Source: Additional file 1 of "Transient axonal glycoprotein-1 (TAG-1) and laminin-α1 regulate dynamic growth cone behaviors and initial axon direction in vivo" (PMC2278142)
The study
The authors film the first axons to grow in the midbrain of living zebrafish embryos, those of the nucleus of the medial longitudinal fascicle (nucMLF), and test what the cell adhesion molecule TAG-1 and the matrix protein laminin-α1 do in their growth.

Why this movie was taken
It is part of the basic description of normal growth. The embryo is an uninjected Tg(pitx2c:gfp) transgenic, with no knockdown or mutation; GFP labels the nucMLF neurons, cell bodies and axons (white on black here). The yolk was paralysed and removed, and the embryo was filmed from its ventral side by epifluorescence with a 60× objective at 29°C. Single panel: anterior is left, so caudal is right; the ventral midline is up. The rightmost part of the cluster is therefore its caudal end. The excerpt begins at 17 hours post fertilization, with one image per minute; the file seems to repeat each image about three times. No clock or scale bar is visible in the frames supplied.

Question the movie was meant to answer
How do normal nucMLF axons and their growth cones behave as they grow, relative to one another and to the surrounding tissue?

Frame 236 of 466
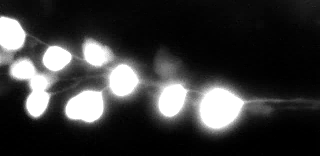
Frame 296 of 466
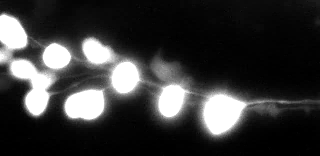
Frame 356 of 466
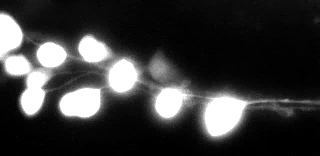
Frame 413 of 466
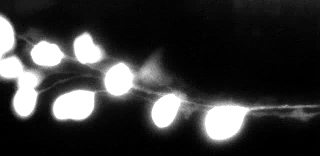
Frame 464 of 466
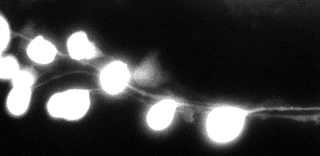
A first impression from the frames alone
The dim midline neuron moves rostrally past its neighbours while a caudal process appears. Seen: up to about frame 296 this neuron stays roughly level with the penultimate soma and keeps its distance from the next soma rostrally. Afterwards it outpaces the shared rostral drift, loses roughly a third of that distance and ends almost touching the more rostral soma. In the same period its veil withdraws and a faint band runs caudally from its caudal corner. The notes describe its shape but not this relative displacement. Inference: the soma may translocate opposite to its new axon, or adhere to the rostral soma. A different depth moving differently, or brightening of the rostral corner, could mimic it.

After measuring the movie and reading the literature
Dim nerve cell body edges toward its neighbour
In one living zebrafish embryo, the body of one dim midbrain nerve cell shifts about 3 to 4 micrometres headward until it almost touches the next cell, and a faint band is seen on its tailward side.

What cannot be claimed comes first. There is no nuclear marker, no depth information and no second wild-type example, so neither movement opposite to a new axon nor adhesion to the rostral soma can be tested here.

What is seen concerns one neuron in one embryo. Only 155 of the 466 frames are distinct. The centroid of the dim midline neuron stays about 43 px from the next rostral soma until roughly frame 250, then closes to 31.6 px, a loss of 27%, while two bright neighbours keep their mutual distance (47.6 to 46.9 px). Row by row the brightness peak moves 8 to 17 px, least in the row farthest from the rostral soma's centre, so 3-4 µm is a fair size. The first reader's onset, frame 296, is late: the approach begins near 244, and the slip past the penultimate soma is already under way at 105.

Outline change alone does not explain it: both flanks move rostrally, the trailing flank more, so the cell moves and contracts. Glow from the rostral soma did not grow on its free side, and two of three simulations of a fixed cell kept the peak in place; the third ran into its window limit. The medial spike shows no net shift, as if the body slid beneath it, although a spike at another depth could do the same.

Several results go against a link with axon birth. Image sharpness jumps between frames 257 and 272, just when a caudal lobe becomes visible, so focus may have revealed rather than timed it. The movement begins before the lobe is visible. My lobe measure showed no lengthening, though it ran along the wrong direction to be decisive. The late band cannot be followed to a tip and other axons run close by. The cluster is reshaping generally, and against a shared deformation this cell is no outlier. Comparable dim cells in S3 and S4, both loss of function, show no similar shift (0 of 2, by eye).

The passages read describe growth cones, not soma movement. Fig 2a shows this same cell nearer its neighbour at 2:34, unremarked. Retreat of cell bodies from forming axons is known in the zebrafish olfactory placode (PMC5561127), and rounding with process withdrawal in spinal neurons (PMC6584357). The most likely account is ordinary: a late neuron settling into its nucleus. What is left as new is one measured small shift.

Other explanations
1. Passive reshaping of the cluster (about 25%). For: somata shift generally; frames 265-460, L-P 50.8 to 63.4 px, cell 2 to R +29%, and cells 2, 3 and 10 move about 16 px rostrally, R 9, P 10, D 20. The affine residual of D (-9 px in x) is no larger than residuals of other cells (up to 12, leave-one-out up to 21), though some of those cells were lost by the tracker. Against: D exceeds both neighbours R and P, and its spike does not follow.
2. Focus or depth change of a tilted cell (about 20%). For: D starts blurred; sharpness jumps near frames 257-272, with more refocusing near 317 and 385; a spike that stays put could lie at another depth. Against: the approach is gradual with no lasting jump, and its breakpoint precedes the first sharpness jump.
3. Glow of R or local brightening as the whole cause (about 5%). Against: R's glow on its free medial side fell (37 to 31 at row 50), and 2 of 3 simulations of a fixed D (1.4x, 1.8x) kept the peak at R+40. For: the third (unbrightened) gave R+25, equal to the observed value, but at the limit of the search window, so it is uninformative; rows nearest R's centre show the largest shift.
4. Adhesion to or pull by R: untested.
5. The band is another axon, including the growth cone marked in Fig 2a: not excluded for the late band. The early bump lies caudal to D while the arrow at 1:45 is rostral to D, so that growth cone does not explain the bump.

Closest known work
Nearest, opened by passages: PMC5561127. In the zebrafish olfactory placode, cell bodies move away from axon tips anchored at the brain surface (retrograde axon extension), mainly passively. Same: a soma displaced away from a forming process. Differs: placode, many tracked cells, anchorage and force tests; here one midbrain cell and an unproven axon.
PMC6584357, opened by passages: zebrafish spinal neurons retract processes, round up, then form an axon. Same: withdrawal and rounding of a differentiating neuron. Differs: spinal cord; there axons nearly always follow retraction (27 of 31 cells).
PMC6039180, abstract only: neurons extend axons toward the islet while migrating away.
PMC2278142, source, opened by passages: same movie; soma movement not described.
Left as new: only a measured 3-4 µm relative soma shift in one nucMLF neuron.

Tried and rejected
Half-max rostral edge of D: sat at the window limit; replaced by gradient edges. Line kymograph for the band: dominated by glow of D, P and L, so band timing is by eye only. Lobe-extent measure: no elongation found; it runs along D's centre row while the lobe points obliquely, and it was not shown to detect a visible case, so it counts neither as proof nor disproof. Affine fit of all somata: some edge cells lost, D not an outlier. Fixed-D simulation: 1 of 3 runs and all trailing-edge outputs hit the window limit. Blurred frames near 86-105 left out of trend fits.

